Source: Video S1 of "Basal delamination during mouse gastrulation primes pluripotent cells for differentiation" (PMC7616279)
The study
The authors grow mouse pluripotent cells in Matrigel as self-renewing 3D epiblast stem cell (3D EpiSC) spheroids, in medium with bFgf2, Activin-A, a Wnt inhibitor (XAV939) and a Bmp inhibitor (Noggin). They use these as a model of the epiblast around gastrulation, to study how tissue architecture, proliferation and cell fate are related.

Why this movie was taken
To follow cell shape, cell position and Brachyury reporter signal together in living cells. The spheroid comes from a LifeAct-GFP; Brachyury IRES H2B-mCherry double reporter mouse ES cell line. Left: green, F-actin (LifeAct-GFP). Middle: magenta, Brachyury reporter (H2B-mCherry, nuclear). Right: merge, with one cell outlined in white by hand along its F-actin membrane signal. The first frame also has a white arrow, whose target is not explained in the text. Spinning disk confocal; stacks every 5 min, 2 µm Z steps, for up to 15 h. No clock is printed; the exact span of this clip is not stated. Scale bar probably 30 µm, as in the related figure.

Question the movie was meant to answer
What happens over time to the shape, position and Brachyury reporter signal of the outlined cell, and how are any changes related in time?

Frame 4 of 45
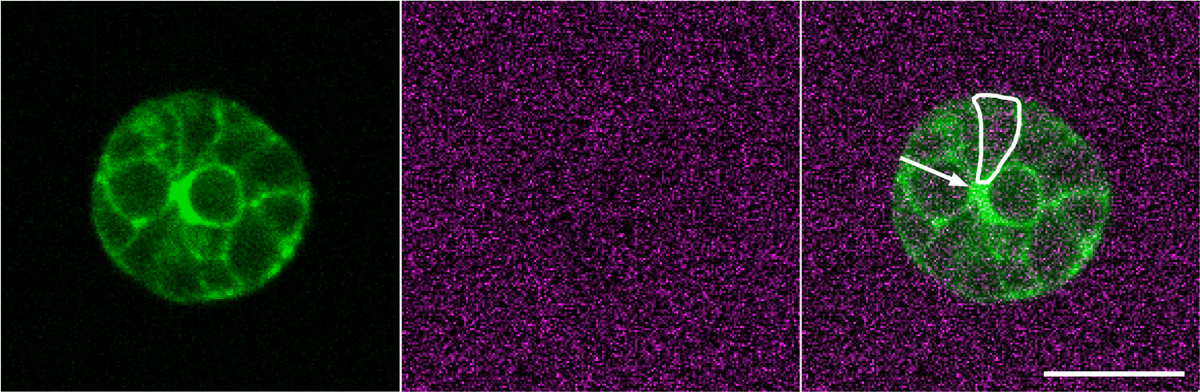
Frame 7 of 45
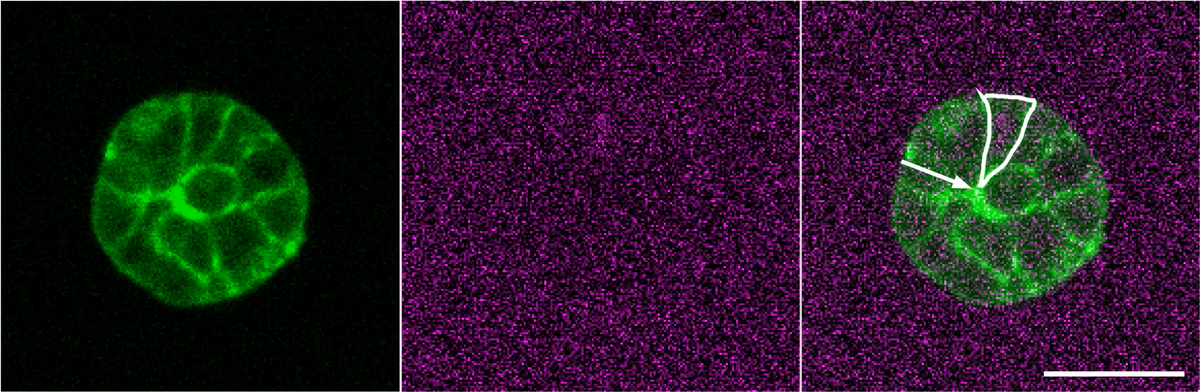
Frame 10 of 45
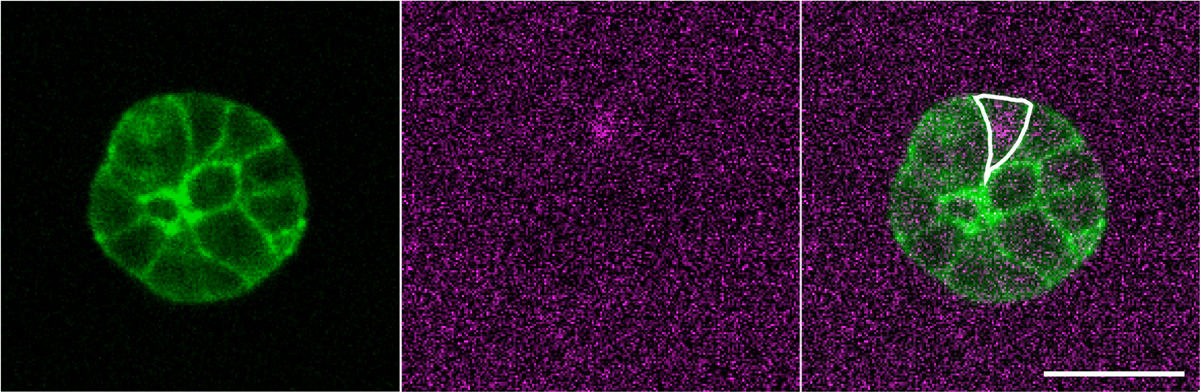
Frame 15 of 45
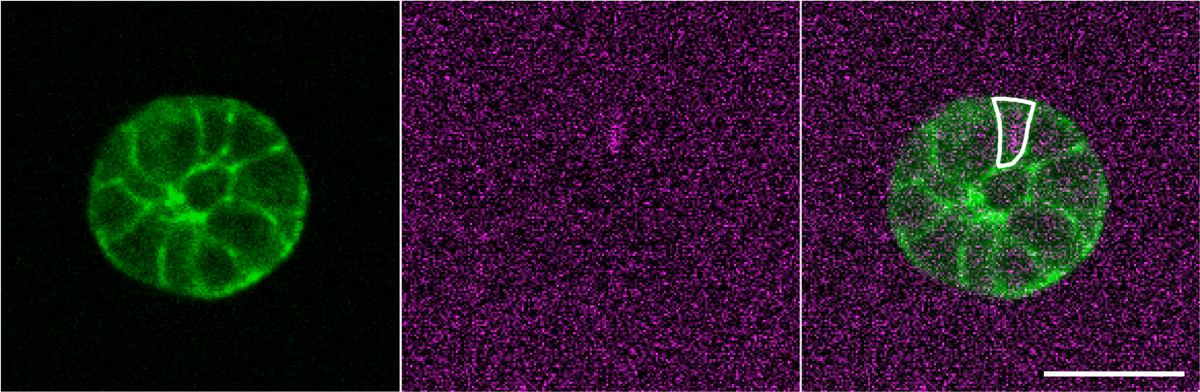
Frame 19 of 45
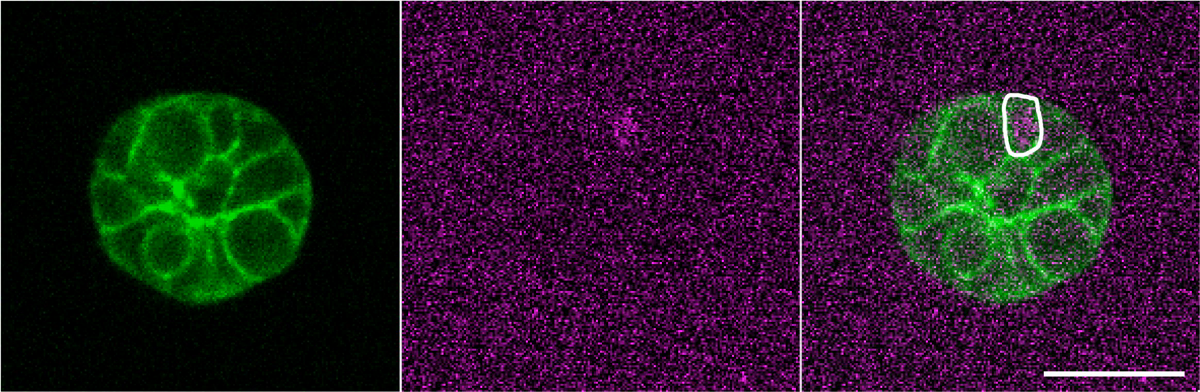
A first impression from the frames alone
Reporter-negative rounded neighbours take the position between the reporter cell and the hub. Frames: a rounded profile appears beside the outlined cell's apex at frame 4. The apex then thins along its cortex and ends against it from about frame 11. As that profile narrows, another rounded profile takes the place between cell and hub at frames 22-28. Inference: the apex may be squeezed off the hub by neighbours competing for apical area, so exit could begin as mechanical displacement rather than a programme inside the reporter cell. The reverse is possible: neighbours may simply fill space left by an apex that is letting go.

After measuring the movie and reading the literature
Neighbours sit where a departing cell was
In one movie of one departing mouse stem cell, rounded neighbours come to lie between it and the centre of the cell ball, but a single plane cannot show whether they pushed it out or filled the space it left.

What cannot be tested comes first: this is one cell, in one plane, of the paper's only movie. Whether a neighbour pushes a cell off the lumen needs 3D contacts, more events and a perturbation. None is available, so cause is untested.

In an epithelium around a small lumen, a leaving cell gives up its apical place and neighbours take it. The rounded profiles the first reader saw are real in 1 of 1 outlined cells. A ring about 11 µm wide lies beside the cell's apex at frame 4, with a smaller profile there at frames 2-3. By frame 13 the cell rests on top of the ring. At frame 22 a second profile takes the place, when a large rounded left neighbour is replaced by a basal and an apical profile, perhaps a division. The ring is reporter-negative, and no other focus shows. Frame similarity dips when both profiles appear, so plane shifts may exaggerate their suddenness.

Did the neighbour push? The evidence divides in time. In favour, the tip of the hand-drawn outline stays wide through frame 5 and thins at frames 6-10, just after the ring appears, and the ring's outer edge moves outward about 1.2 µm in frames 4-10. Against, the ring's area falls after frame 4, and most of the later retreat happens while its edge moves back inward. The paper's own curve for this cell has apical length falling from time zero, which conflicts with the outline.

Reporter timing does not settle it. Signal is indistinguishable from background at frames 1-2 and above all 20 matched positions at frames 4-5, about when the ring appears. Since a fluorescent protein must be made and mature, transcription probably began earlier, but that is inference. A right-hand neighbour that also ends on the ring stays near background to frame 15 but rises slightly later, so it is not a clean control.

The source paper already argues that proliferation-induced crowding triggers delamination, and Figure 3G shows the interposed ring without discussing it. Constriction by the ingressing cell itself is known in the mouse streak, and rounded cells beside the lumen are expected from apical mitosis.

My best guess, about 50%, is self-withdrawal with neighbours filling in; a contributory neighbour push stands at about 25%. What is left as new is a description of one event. Tracking the original Z stacks across many delaminations would decide it.

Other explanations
1. Displacement by neighbours as a contributory trigger (about 25%). For: P1's ring precedes sharp tip thinning by 2-3 frames; P1 moves outward about 1.2 µm in frames 4-10; L is rounded beside the cell at 12-21, when the outline is narrow at several frames (minor axis 37-38 px at 15-18); the source paper shows proliferation and crowding promote delamination. Against: P1 shrinks after frame 4 and moves back inward during the later retreat; Fig 3H has the apex shrinking from time 0.
2. Plane change or rotation makes the profiles appear (about 20%). For: low correlation at steps 3-4 and 20-23; outlines drawn in individual Z planes. Against: P1 persists about 17 frames and the paper scores loss of lumen contact for this cell.
3. P1 is mitotic (unlikely): about 85 min without in-plane division, about 10 µm against 13-15 for L. L is the better candidate, and P2 may be its daughter; neither is proven without a nuclear marker.
4. P1 is a lumen or vacuole (unlikely): interior resembles neighbouring cytoplasm and it later becomes a wedge-shaped cell-like profile.
In-plane comparison, 1 cell: right-hand neighbour N1 also ends on P1 by eye and stays near background to frame 15 (-11 to 0), but is slightly raised in frames 16-20 (6; 0 of 20 controls as high) and 21-25 (10; 1 of 20). This could be weak onset or spill-over, so N1 does not refute displacement.

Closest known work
Nearest, opened: PMC7616279 (source). Same spheroid, same cell, same general idea (crowding promotes delamination). Left as new: only the description, in 1 cell, of which profiles lie between cell and hub and when. PMC10171865 (passages opened): mouse streak cells ingress by ratchet-like apical constriction, 48% as isolated events, the rest in pairs or small groups; differs in being in vivo and, in the passages read, not scoring rounded neighbours. PMC3704669 (passages opened): mouse epiblast apical mitosis; nuclear migration speed did not correlate with neighbour spacing; not about delamination. PMC8854694 (passages opened): epiblast cells round and divide apically and normally reintegrate; mutant escape is apical. PMC12185762 (passages opened): Xenopus crowding, apical reduction and extrusion. PMC4696517 (abstract only): rounding cells push on or escape confinement. PMC6224566 (abstract only): transformed zebrafish cells extrude with their own cytokinetic machinery.

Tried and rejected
Narrowed on recheck: my earlier claims that P1 is stationary (it moves out about 1.2 µm in frames 4-10, then back), that the reporter is on at frames 1-3 (frames 1-2 are not), and that N1 is a reporter-negative control (slight late rise).
Watershed over-split profiles; replaced by a closed-contour fit checked by eye, unreliable for P1 at 2-3 and L at 8-11. Whole-outline magenta with a corner background under-read early reporter; replaced by matched-radius discs. The z values in a check treat overlapping discs as independent; control ranks from a check are preferred, though neighbouring discs there still overlap. P1, L and N1 seeds were placed by hand. Hub gap uses a fixed threshold and gives release near frame 13, against 90 min (frame 19) in Fig 3H. The outline's late inward extension (frames 39-45) was not pursued. Searches for neighbour mitosis causing delamination found no direct match, which is not proof of absence.

